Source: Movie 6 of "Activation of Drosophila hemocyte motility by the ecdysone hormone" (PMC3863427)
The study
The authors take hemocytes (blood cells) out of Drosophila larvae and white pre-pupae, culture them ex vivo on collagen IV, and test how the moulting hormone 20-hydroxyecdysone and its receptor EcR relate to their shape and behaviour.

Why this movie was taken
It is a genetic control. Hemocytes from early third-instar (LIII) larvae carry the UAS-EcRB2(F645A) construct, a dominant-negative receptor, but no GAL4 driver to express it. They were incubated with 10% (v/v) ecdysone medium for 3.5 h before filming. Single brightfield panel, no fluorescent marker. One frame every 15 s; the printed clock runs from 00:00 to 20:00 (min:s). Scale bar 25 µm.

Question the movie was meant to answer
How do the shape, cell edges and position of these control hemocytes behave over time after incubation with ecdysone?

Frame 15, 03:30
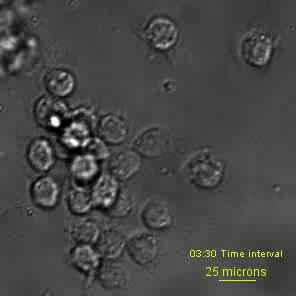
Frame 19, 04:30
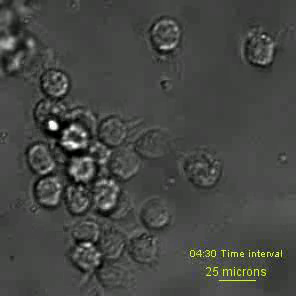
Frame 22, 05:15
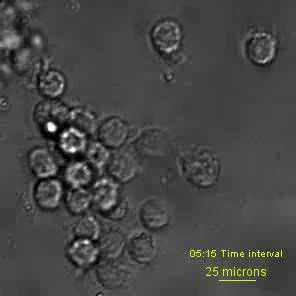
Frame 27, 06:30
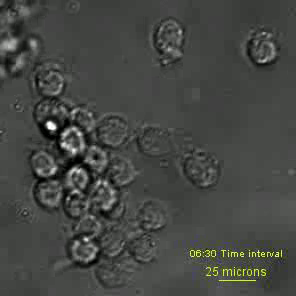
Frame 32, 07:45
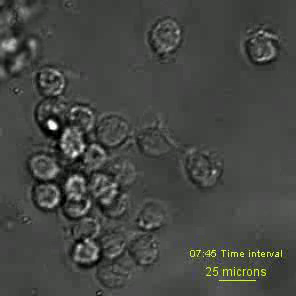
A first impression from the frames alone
A process meets a distant particle, which then moves steadily to the cell as if reeled in. Seen: the particle stays within a few micrometres of its place for over 4 min. The cell shows fine processes on the facing side from about 03:30, and a curved one meets the particle at about 05:00. The particle then moves toward the cell at very roughly 8 µm per min while the facing lobe broadens, reaching its tip by 06:15-06:30. Established: macrophages can catch targets with filopodia and pull them in by retraction. Inference: the onset of movement at contact argues for capture over diffusion. Whether the cell sensed the particle beforehand is open, because it also made processes in other directions.

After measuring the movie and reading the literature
Fly blood cell pulls in a nearby particle
In one event, a fly blood cell put out thin processes and a small stationary particle then moved about 18 micrometres to it in just over two minutes and seemed to stay on its surface without being swallowed.

Fly plasmatocytes are macrophages, so catching debris is part of their job. In this movie one cell appears to catch one particle (n = 1).

For nearly four minutes the particle hardly moves: its centroid ranges over 1.2 by 0.8 µm. A free particle of that size should wander about 3 µm in each 15 s (calculated), so it was stuck or tethered. It was not tied tightly to this cell, which itself moved over 3.1 by 5.8 µm with little correlation (0.29 and 0.11, 15 steps). The particle shifts slightly at 04:00 and clearly approaches from 04:30. At 05:00 a curved process joins it to the cell. It travels 18 µm net in 2 min 15 s, about 8 µm per min, with jogs and a slow phase, and meets a bulging lobe at 06:15-06:30. Five other regions do not share this motion, and two compression keyframes show it independently.

So the observation holds, with corrections. The run is not strictly steady, and clear movement comes about 30 s before the unmistakable contact. Detail between cell and particle does rise at 04:00-04:15, which suggests an earlier faint contact but does not prove it. A similar blob hangs on the cell to the end, but it is indistinct for about a minute after arrival, and an automatic search found it in only 14 of 46 frames.

Retraction of an attached process is the best explanation (about 80%). An unseen pre-existing thread is the main rival. Attachment, force and actin are untested. Sensing in advance is not supported: processes grew in other directions at least as strongly.

There were no clear repeats in five other movies. A particle in s7 was not retrieved although processes pointed at it, and one in s8 moved 0.9 µm net in 20 min. No link to ecdysone can be drawn. File numbering suggests this is Movie 5, not Movie 6 (inference).

The paper does not report it in the passages read, Figs 1-4, Figs S1-S3 or the movie legends. The behaviour is known: embryonic fly macrophages use filopods of up to about 20 µm to draw in small debris, sometimes in wild type (PMC7262594), and retracting processes leave beads tethered, often not engulfed, in another cell type (PMC6032007). What is left is a good single example in a new setting.

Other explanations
1. Pre-existing invisible thread or the cell's own shed fragment, later reeled in: about 13%. For: movement slightly precedes the clear contact; anchoring before contact fits. Against: in frames 1-16 the cell moved over 3.1 by 5.8 µm while the particle moved 1.2 by 0.8 µm, with step correlations 0.29 (y) and 0.11 (x), n = 15 steps. A slack thread is not excluded.
2. Release from the substrate followed by chance drift or flow to the cell: about 5%. Against: 18 µm directed run, no shared motion of five other regions. Free particles were not tracked as a null, because they appear for single frames, so this stays open.
3. Stage drift or lamella advance alone: about 1%; the particle itself moves 26 px.
4. Codec artefact: under 1%; keyframes 13 and 25 agree.

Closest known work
Nearest: PMC7262594 (opened). Drosophila embryonic macrophages extend filopods, up to about 20 µm in Arp2/3-pathway mutants, and draw small pieces of debris into the cell; also sometimes seen in wild type, and classed in 5% of control events with UV-killed corpses. Same: fly macrophage, thin process, similar reach, small debris, 15 s frames. Differs: embryo, in vivo, actin label, engulfment seen.
PMC6032007 (opened): in a mast-cell line with a fish receptor, protrusions contact beads, retract and leave them tethered on the surface, often not engulfed. Same sequence; different cell.
PMC3791455 (opened): mouse macrophages; surface-bound bacteria are NOT pulled by filopodia alone, a lamellipodium is needed. It cites Kress et al. 2007 (PMC1913848, not openable) for filopodia as pulling tentacles.
PMC3812043 (opened): ecdysone increases hemocyte binding and engulfment; passages read do not describe reeling.
Left as new: only the setting (ex vivo, ecdysone-treated larval hemocyte) and apparent holding without engulfment.

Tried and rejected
Centroid tracker off-centre near the cell edge, replaced by template plus core positions. Corner-debris drift estimate unusable; replaced by five regions, two with weak match. Cell mask merged cell and particle. Directional bias of processes toward the particle: looked for, not found. Post-capture blob search: 14 of 46 frames. Free-particle null: not obtained. s7 tracker noisy because the particle rotates; s11 template jumped. Search for phagocytic tentacles gave unrelated papers.

